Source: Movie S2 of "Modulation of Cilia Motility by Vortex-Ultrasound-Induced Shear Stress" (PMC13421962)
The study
The authors use vortex ultrasound (VUS), which makes a swirling fluid flow, to apply local shear stress to cultured cells, and examine primary cilia and calcium signalling.

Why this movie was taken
It tests repeated stimulation. The cell is a living mouse kidney collecting-duct cell (IMCD3) stably expressing SSTR3-GFP, which marks the primary cilium (green); cells were serum-starved for 24 h to promote cilia. One cilium, described as upright, is filmed by live fluorescence microscopy in a single panel. The legend gives 5 s of baseline, then three 30 s VUS stimulations (0.37 dyn/cm2; 3.5 MHz, 500 kPa) separated by 10 s. The printed clock runs from 0 to 178 sec; stimulation is not marked in the frames seen, so its exact timing on the clock is unsure. The scale bar has no stated length.

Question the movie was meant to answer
What, if anything, happens to the position and shape of the cilium over the recording with repeated stimulation?

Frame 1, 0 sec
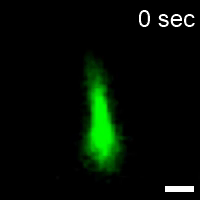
A serum-starved kidney collecting-duct cell has left the division cycle and built a primary cilium, a single non-motile rod that normally projects from its apical surface into the tubule fluid. From other work, microtubule doublets growing from the basal body, a modified mother centriole, stiffen the rod. The transition zone at its base keeps the ciliary membrane distinct, which lets receptors such as SSTR3 concentrate there. SSTR3-GFP therefore outlines the ciliary membrane but reports neither calcium nor the axoneme directly.

Fluid drag can bend such a rod, with its shape set by axonemal stiffness and by how firmly the base is anchored. Whether bending itself triggers ciliary calcium entry is disputed. Repeated vortex ultrasound asks whether this cilium deflects, springs back, or keeps a new posture.

At clock 0, which should be baseline, the cilium is a nearly straight, slightly tilted rod with no sharp bend. SSTR3-GFP is strong along a broad portion and fades toward a narrow end. The broad end is probably the base and the faint end the tip, but a cilium leaning out of focus could give the same gradient, so receptor density and true length cannot be read from it. One frame cannot show whether the cilium is still.

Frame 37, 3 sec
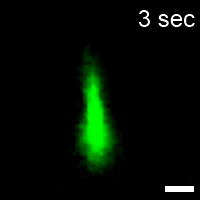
The cilium holds its posture during what should still be baseline, as expected of a non-motile rod stiffened by microtubules and anchored at its base. It stays nearly straight, and its lean varies only slightly, with no regular beat or growing bend. In other kidney epithelial cells, thermal forces and actin-myosin activity around the basal body make resting primary cilia waver like this; either could contribute here, but this film cannot separate them.

By 3 sec the broad, probably basal part and the shaft have moved sideways together by roughly a fifth of the scale bar, mostly at the end of the interval. Fluid drag on an anchored rod should displace the tip more than the base, so this looks more like a small shift of the cell, the base or the stage than bending. SSTR3-GFP reaches slightly farther toward the tip, more likely through a change in tilt or focus than through growth or receptor transport within three seconds. Later frames must show whether the shift lasts.

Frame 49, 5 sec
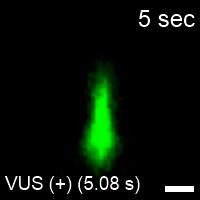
The resting cilium pivots just before stimulation starts. The film marks VUS onset at 5.08 s, yet by late in the fourth second the lean has already swung toward vertical and the SSTR3-GFP outline has shortened. The tip end moves sideways by about half a scale bar and the probable base much less, as expected of a stiff rod rocking about an anchored base. The shaft stays nearly straight, so this looks more like tilting than bending along the axoneme.

The shortening is probably the rod tipping toward the viewing axis, or its tip leaving focus; in other cells, ciliary resorption takes minutes to hours. Thermal forces, basal actin-myosin activity or residual fluid motion could drive the swing.

The resting posture is therefore less steady than my 3-sec note implied. VUS has only just begun, so nothing here can yet be credited to it, and any response must exceed this baseline wobble.

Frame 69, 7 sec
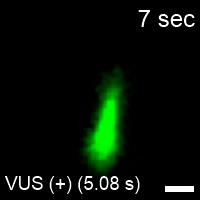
In the first two seconds after the marked VUS onset, the cilium holds its near-vertical posture, then leans past it, away from the side it leaned to at the start. Most of the swing comes between 6 and 7 sec. The tip end travels sideways by about 0.4 scale bar and the probable base by about a tenth, while the shaft stays almost straight. This fits a stiff axoneme rocking on a compliant basal anchorage better than a curve developing along the shaft.

Fluid drag from VUS could drive the lean. At about 11° it lies outside the whole baseline range, which ran from about 5° on the other side to just past vertical. Five seconds of baseline is a short sample, however, so basal actin-myosin activity or passive wobble remain possible. A micrometre-scale rod in viscous fluid should follow steady flow quickly, so the roughly one-second lag would need slow build-up of the vortex or yielding at the base.

The strong SSTR3-GFP portion shortens at its tip end, probably because the tip tilts out of focus rather than because receptor is lost. A lean that persists or grows would favour a flow response.

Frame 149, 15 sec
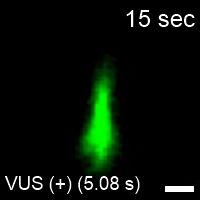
The cilium rocks back and forth under VUS and does not settle into a steady flow-bent posture. Its lean deepens to about 18° by 8 sec, eases to about 10° through 10 to 12 sec, returns by 14 sec, then swings nearly upright by 15 sec. In that last, fastest swing the tip end crosses almost half a scale bar and the probable base clearly less, while the shaft stays almost straight. The microtubule axoneme therefore still behaves as a stiff rod on a yielding base.

Steady drag should hold a lean for as long as flow lasts. VUS is still marked on, so the recovery weakens my 7-sec idea of a sustained flow response. Yet both the peak lean and the final swing of more than 10° clearly exceed the baseline wobble of about 6°, so the cilium has become more mobile since onset. Unsteady streaming is a natural cause; thermal forces or basal actin-myosin activity could also reverse the tilt.

SSTR3-GFP now extends farther toward the tip, probably because the rod lies better within focus; growth is unlikely in eight seconds.

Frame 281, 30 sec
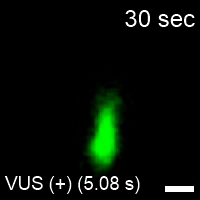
The cilium now changes mainly in depth, probably by tipping toward the viewing axis while its base stays put. The SSTR3-GFP outline draws back from the tip end by about one scale bar, mostly between 15 and 20 sec, while the probable base scarcely moves. Sideways rocking continues, but in smaller swings, and the shaft shows no clear bend.

The outline partly lengthens by 23 and 27 sec and shortens again at 25 and 30 sec. Such reversals argue against resorption or steady bleaching and favour a rod whose tip moves in and out of focus. Focus drift could add to this, although the base shows no obvious extra blur.

My 15-sec note judged posture only from sideways lean; an out-of-plane shift lasting about ten seconds is possible. If VUS is still on, drag could hold it there, but the outline also shortened before onset, so causation remains open. Recovery once flow stops would support drag.

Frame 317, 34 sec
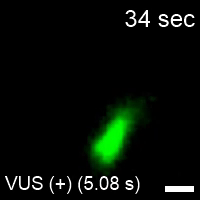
The cilium rocks to one side late in what should be the first stimulation, then holds its new lean. Most of the swing occurs around 31 sec. The posture then persists with small wavers through 33 sec and deepens slightly by 34 sec. The bright tipward end travels about half a scale bar while the probable base moves only about a tenth, again fitting rotation about a compliant basal anchorage.

The strong SSTR3-GFP shaft stays straight, but the faint tip veers farther over than the shaft. That could be the first hint of bending in the more flexible distal axoneme, where microtubules are fewer in other primary cilia, or simply a tip blurred out of focus.

Holding a lean for about three seconds suits sustained drag better than the earlier reversals did. Yet it begins some 26 sec after marked onset, so a steady flow alone would not explain it; changing streaming, basal yielding or actin-myosin activity could. By the legend, VUS should stop near 35 sec, and prompt recovery then would favour drag.

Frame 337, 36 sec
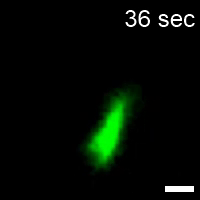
The cilium begins to right itself as the first stimulation ends, partly recovering as a released elastic rod would. The VUS mark disappears during second 35, and within about a second the lean falls from about 30° to 21°. The strong SSTR3-GFP outline reaches about a third of a scale bar farther toward the tip, while the probable base shifts only slightly. The tip is probably coming back toward the focal plane; receptor delivery or growth would be too slow.

Falling drag would let the basal anchorage and stiff axoneme recoil, delayed a little by the fluid spinning down. This is the recovery my earlier notes said would favour drag, and it is larger than the baseline wobble. However, an equally fast swing occurred at 15 sec with VUS on, so spontaneous rocking could coincide.

The faint tip now lies closer to the shaft's line, leaving distal bending unproven. The mark also confirms that the earlier reversals happened with VUS on, so the first stimulation did not hold one steady posture.

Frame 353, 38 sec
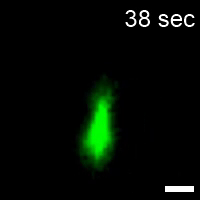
The cilium continues righting itself with VUS apparently off, swinging from a clear lean to nearly upright. The tilt eases slowly through 36 and most of 37 sec, then swings fastest just before the 38-sec frame. The bright tipward end travels about 0.6 scale bar and the probable base about a quarter, so rotation on a yielding anchorage is joined by a small shift of the base itself.

The posture now resembles the one just before onset, which fits elastic return after drag is removed. Yet a passively released rod should recoil fastest at first and then slow, whereas this recovery speeds up late. This weakens my 36-sec case for simple recoil. Uneven decay of the fluid flow, basal actin-myosin activity or chance rocking could fit better, and the cilium also stood nearly upright at 15 sec with VUS on.

The faint SSTR3-GFP tip again lines up with the shaft, leaving no sign of a lasting distal bend. Holding upright through the remaining pause would support a resting posture.

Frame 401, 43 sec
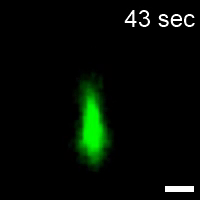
The cilium completes its return to the lean it had before any flow. It drifts across vertical by about 41 sec and then stays 3 to 4° to its starting side, within the range seen during baseline. The bright tipward end travels about half a scale bar and the probable base less, while the shaft remains straight. Full angular recovery within about six seconds of flow stopping fits a basal anchorage and axoneme that spring back to a preferred angle, as slow post-flow return does in other cultured primary cilia (PMC3555858). The uneven pace still leaves room for basal actin-myosin activity, thermal forces or residual streaming.

The cilium also tips in depth. Its SSTR3-GFP outline extends toward the tip by nearly a scale bar by 40 sec, and its total signal rises, then both fall back by 42 sec while the base end holds. Growth and resorption are too slow to explain this; the tip probably passes through the focal plane.

That excursion approaches the one seen under VUS, so the outline shortening I linked tentatively to drag at 30 sec now looks less specific to flow.

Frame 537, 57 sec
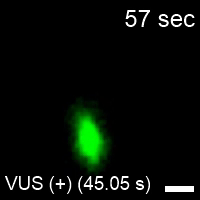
The cilium tips in depth again as the second stimulation begins, and it stays tipped for longer than it did during the pause. Its SSTR3-GFP outline withdraws from the tip end by about 0.8 scale bar, roughly a third of that by the marked onset at 45.05 s and most of the rest abruptly between 48 and 50 sec, while the base end holds. The faint tip broadens as the outline shortens, which suits a tip leaving focus better than resorption or receptor loss.

A short outline has now appeared under VUS twice, so my 43-sec note may have discounted drag too far. But the early part of this change cannot have been caused by flow that had barely started, so VUS may at most deepen or hold the tilt.

Late on, between 55 and 57 sec, the cilium swings across vertical to about 8° on its starting side, its tip end moving nearly half a scale bar and its base much less. This lean is opposite to that at 34 sec, so a fixed drag direction is unlikely; unsteady streaming or basal actin-myosin activity could turn the rod, and its resting tilt already lay slightly to that side.

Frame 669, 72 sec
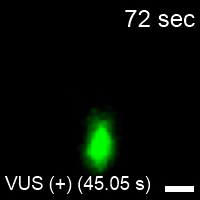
The cilium swings back across vertical under the second VUS and, late on, leans toward the side it favoured near the end of the first. The earlier opposite lean eases by 62 sec, and the largest change comes between 64 and 67 sec. Over the interval the bright tipward end travels about half a scale bar and the probable base about a fifth, so rotation on a compliant anchorage is joined by slight movement of the base. The shaft stays straight.

A similar late lean in both stimulations could reflect slow vortex build-up or gradual yielding at the base. However, it is smaller this time and nearly vanishes at 70 sec, so basal actin-myosin activity or chance rocking remains plausible.

The SSTR3-GFP outline also extends tipward by 64 sec, then withdraws by roughly half a scale bar, with its base end held. That reversal again suits tipping in depth, not resorption, and shows that VUS does not lock the cilium into the shortened view seen at 50 sec.

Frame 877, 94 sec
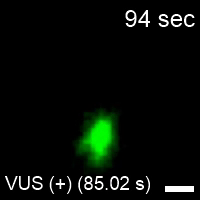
The cilium does not right itself promptly in the second pause. With the VUS mark gone, it keeps its lean at 76 sec, deepens it to about 17° by 79 sec, and stands nearly upright only by 83 sec, still short of the opposite tilt it regained in the first pause. A rod released from drag should not lean further, so this weakens the elastic-recoil reading of the first pause and favours basal actin-myosin activity, passive wobble or residual streaming. The SSTR3-GFP core is also slightly shorter and rounder by 83 sec, before the third onset at 85.02 sec, so tipping in depth again needs no flow.

Under the third VUS, the probable base and shaft shift together by about a fifth of the scale bar between 90 and 93 sec, suggesting that the cell or basal anchorage moves too, while the brightest SSTR3-GFP moves tipward. A faint side lobe stands out near the base at 94 sec. A broader shoulder on the same side accompanied earlier leans, near 10 to 15 and 36 sec, so the lobe need not be new. It could be a defocused part of a tipped or bent cilium, or ciliary membrane bulging outward; only persistence would support a real shape change.

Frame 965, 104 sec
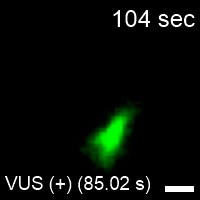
The cilium leans again during the third VUS, and this time its shaft looks bent near the base. Most of the tilt develops between 94 and 97 sec, reaching about 30° by 98 sec, and, apart from a brief easing at 102 sec, it is held to 104 sec. The bright tipward end travels about 0.7 scale bar and the probable basal region about a quarter, so rotation is joined by movement of the anchorage, cell or stage. From about 95 sec the shaft stands some 10 to 15° more upright near its base than farther out, whereas at the same lean at 34 sec it was nearly straight. Other primary cilia under flow can rotate rigidly or deflect in a hinged or kinked way (PMC3555858). Drag could sustain the lean, but its onset some ten seconds after VUS began also allows basal yielding or actin-myosin activity.

The SSTR3-GFP side lobe persists and moves with the shaft, so it is no one-frame flicker. The basal region is now a faint fan, while the tipward shaft is narrow and extends farther. The rod has probably tipped so that its distal part is nearer focus and its base is blurred. That shift coincides with the apparent bend, so structure in the basal haze could contribute; my 94-sec test was too simple, because defocus can persist too.

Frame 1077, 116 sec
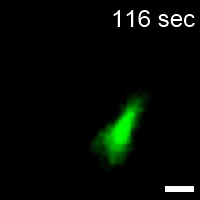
The cilium stays leaning through the end of the third VUS, and its basal region keeps a forked outline. The tilt eases around 108 sec but never reaches upright, and deepens again between 114 and 116 sec, as the VUS mark disappears. In that last swing the tip end moves about a third of a scale bar and the probable base about half as far, again rotation on a moving anchorage. Released drag should not deepen the lean, although one frame this soon after flow cannot rule out slower recovery.

By 108 sec the SSTR3-GFP outline reaches about half a scale bar farther tipward, then partly withdraws, probably because the rod tips through focus.

The shaft stays more upright near its base than farther out, and the faint side lobe persists as the shaft sharpens, often with a dim gap between them. Simple blur of a straight base explains this less well than it seemed to at 104 sec. A proximal bend, bulging membrane or receptor in nearby cell membrane could; recovery in the coming frames would test whether it is lasting.

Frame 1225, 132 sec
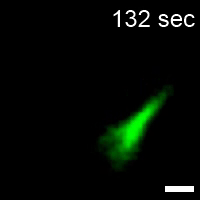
The cilium does not recover a steady upright posture after the third stimulation. With no VUS mark showing, its lean eases slowly until 127 sec, then reverses sharply between 129 and 132 sec, ending in the strongest lean so far. In that swing the faint tip travels nearly a scale bar and the probable base about a third as far. Drag that stopped some 14 seconds earlier should not drive this, so basal actin-myosin activity, a loosened anchorage or residual fluid motion are likelier; the slow recovery I left open at 116 sec was at best brief and partial.

By 132 sec the SSTR3-GFP shaft is steeper near its base than farther out, the clearest hint yet of gentle bending, though overlap with the blurred base could mimic it. The shaft also narrows and reaches farther tipward, probably by tilting into focus.

The side lobe outlasts the flow by about 17 seconds, so ongoing drag is not holding it. Whether it is bent cilium, bulging membrane or nearby cell membrane remains open.

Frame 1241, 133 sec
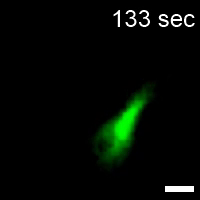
The cilium partly rights itself within about a second, so the extreme lean at 132 sec was a brief excursion and not a new posture. It first leans slightly further, then swings back quickly in the second half of the interval. The faint tip ends about 0.6 scale bar to the side and the basal region shifts about a third, again rotation on a moving anchorage. VUS has been off for over 15 seconds, so basal actin-myosin activity, passive wobble or cell movement fits better than drag.

The strong SSTR3-GFP shaft is shorter and broader, probably because the rod tips toward the viewing axis. The steeper section near its base is clearest at the deepest lean and then softens, suggesting reversible flexing or projection, not a fixed kink.

The side lobe now surrounds a dark centre. A membrane bulge or a proximal loop could look hollow with a membrane marker, but defocus can also make rings, so this needs to persist.

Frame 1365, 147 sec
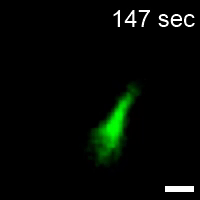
The cilium leans again, then keeps a moderate lean without flow: about 30 seconds after the third VUS, it still tilts to the side it favoured late in that stimulation. The partial righting at 133 sec does not last; the tilt rebounds to about 34° by 135 sec, eases to about 23° by 143 sec, deepens slightly at 145 sec and eases again by 147 sec. The tip end retreats by about half a scale bar in all and the basal region by less. Drag should have gone by now, so a basal anchorage that has yielded or been reset by actin-myosin activity is a likelier cause, although slow cell drift could also contribute.

The SSTR3-GFP outline extends tipward by up to half a scale bar by 143 sec and then withdraws while the base end holds, so the rod is probably still tipping through focus. The shaft stays steeper near its base throughout. This keeps gentle bending plausible, but overlap with the basal haze remains a rival.

The side lobe persists, and its dark centre lasts some seconds before it breaks up and fills by 147 sec, weakening my hollow-bulge or loop reading at 133 sec.

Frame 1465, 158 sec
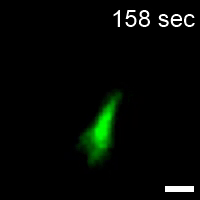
The cilium leans further, then slowly rights itself while the whole structure drifts sideways, more than 40 seconds after the third VUS. The tilt deepens between 147 and 149 sec, is largely held to 152 sec, and eases steadily to 158 sec. In that recovery the tip end travels about 0.7 scale bar, the shaft about half and the basal region about a third. Rotation is thus joined by substantial movement of the base, cell or stage, more gradual than the earlier swings. My 147-sec suggestion of a yielded or reset anchorage therefore needs qualifying: the lean is not fixed, and actin-myosin-driven basal movement or cell drift fits better than leftover drag.

The SSTR3-GFP shaft remains slightly steeper near its base, keeping gentle bending possible but unproven. The side lobe persists and shifts the same way as the base, though less than the shaft, suggesting a link to the basal region or cell surface. By 158 sec it forms a clear fork, so proximal cilium, membrane bulge and defocused nearby membrane all remain possible.

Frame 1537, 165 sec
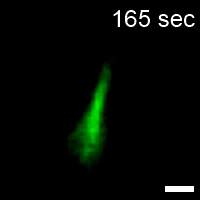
The cilium probably lays itself further across the focal plane about 45 seconds after the third VUS. Its SSTR3-GFP outline reaches nearly a scale bar farther tipward, with much of that gained within the first two seconds, while the base end scarcely changes. The bright shaft also narrows and dims although the total signal barely falls, as expected when membrane once stacked along the viewing axis is spread out in projection; ciliary growth is far too slow.

The lean eases to about 13° by 159 sec, deepens slightly to 164 sec, then eases again as the tip moves back by about a third of a scale bar. This continued rocking without flow keeps thermal forces or basal actin-myosin activity ahead of leftover drag.

Overall, shaft, base and side lobe shift together by about a third of the scale bar, which favours cell or stage drift more than my 158-sec note did. The clear fork softens into a fan, so it was not a fixed shape; proximal cilium or defocused membrane still fits.

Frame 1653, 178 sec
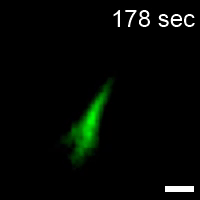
The cilium is still rocking and leaning about a minute after the third VUS. Its SSTR3-GFP outline withdraws by about 0.6 scale bar by 168 sec, largely returns by 170 sec as the tip swings nearly a scale bar sideways, then withdraws again by 174 sec, so the rod keeps tipping through focus.

The lean then deepens to about 20°, roughly twice that at 165 sec. Over the interval the probable base moves about 0.4 scale bar sideways, away from the lean, and the tip moves less the other way. Drag on an anchored rod would not do this; actin-myosin-driven basal movement, or cell drift combined with tilting, fits better.

The shaft is still slightly steeper near its base, and the fork reappears, with its side lobe shifting with the base. A change near the base that outlasts flow by a minute is therefore plausible, but proximal bending, bulging membrane and defocus remain unresolved. The lean has outlasted repeated VUS, yet without an unstimulated cilium filmed this long, slow drift could explain it equally well.

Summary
A serum-starved kidney collecting-duct cell carries a primary cilium: a non-motile, microtubule-stiffened rod anchored at its basal body. SSTR3-GFP outlines the ciliary membrane. Fluid drag, basal actin-myosin activity and thermal forces could all tilt such a rod.

Before flow the cilium wavered by only about 6°, around a lean of about 3°. During the first VUS (5 to 35 s) it pivoted as a nearly straight rod to the opposite side, reaching about 18° by 8 s, reversing, then reaching about 30° by 34 s. It was back at its starting lean by about 42 s. During the second (45 to about 75 s) it stayed mostly near vertical, with leans to either side of about 10° or less. Its lean deepened after flow stopped, to about 17° at 79 s, and it stood nearly upright by 83 s. During the third (85 to about 115 s) it leaned to about 30° by 98 s, looked bent near its base, and showed a faint side lobe. This lean lasted: it peaked near 40° at 132 s without flow, was still about 20° at 178 s, and fell to about 3° only by 202 s. The film ends at 210 s with the cilium nearly upright. Changes in outline length suggest tipping through focus throughout.

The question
The cilium's position and projected shape change, and recovery is slower after later stimulations. After the first, it regains its starting lean within about seven seconds. In the second ten-second pause it reaches only near vertical. After the third, the lean takes nearly 90 s to fade, and even then it stays slightly on the opposite side from the start. The apparent proximal bend also weakens as the lean fades, so neither change is shown to be permanent. The probable base moved about a scale bar toward the lean between about 93 and 132 s, then back well past its start; it ends more than a scale bar away.

This fits a basal anchorage or proximal axoneme that yields under repeated VUS and recovers slowly. It does not show that VUS caused it: the strongest lean (132 s) came without flow, and depth, cell drift and stage drift are unresolved in one cilium. The paper's single-stimulation film does not settle it: that cilium kept leaning further as VUS stopped and still swung by about 25° without flow. Neither film has an unstimulated control, and five seconds of baseline is short. In other cultured cilia, a second bout of flow met a stiffer shaft and base and caused less deflection (PMC4736039), at a higher shear stress than here. Narrowing and dimming late in the film are partly imaging effects, because total SSTR3-GFP signal falls to about 28% of its start, probably through bleaching and defocus.

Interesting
1. The cilium's large swings without flow come only after VUS has begun (36 to 38 s, 129 to 133 s); baseline motion is much smaller. Actin-driven motion of the basal body is known to move cilia (PMC7105448), so VUS might stir up or loosen the cortex around it. I am confident of the motion but not its cause. Blebbistatin, basal-body and substrate-bead tracking, and sham-exposed cilia filmed for as long would separate these.

2. The shaft is more upright near its base than farther out from about 95 s, by some 10 to 15°, easing to about 5° after 200 s. At the same lean at 34 s it was nearly straight. The proximal axoneme or its anchorage may have become more compliant, but the change coincides with a shift in focus, so my confidence is moderate at best. Three-dimensional shape tracking, with optical-tweezer stiffness measurements before and after VUS or sham exposure, would test it.

3. A side lobe stands out at 94 s and persists, changing form, to about 200 s, then merges into a faint basal fan. Earlier leans showed a weaker shoulder on the same side. It could be a proximal bend, bulging membrane, ciliary-pocket membrane or defocus. Its persistence is fairly certain; its identity is not. Fast three-dimensional imaging with axonemal, basal-body and plasma-membrane markers would distinguish these.

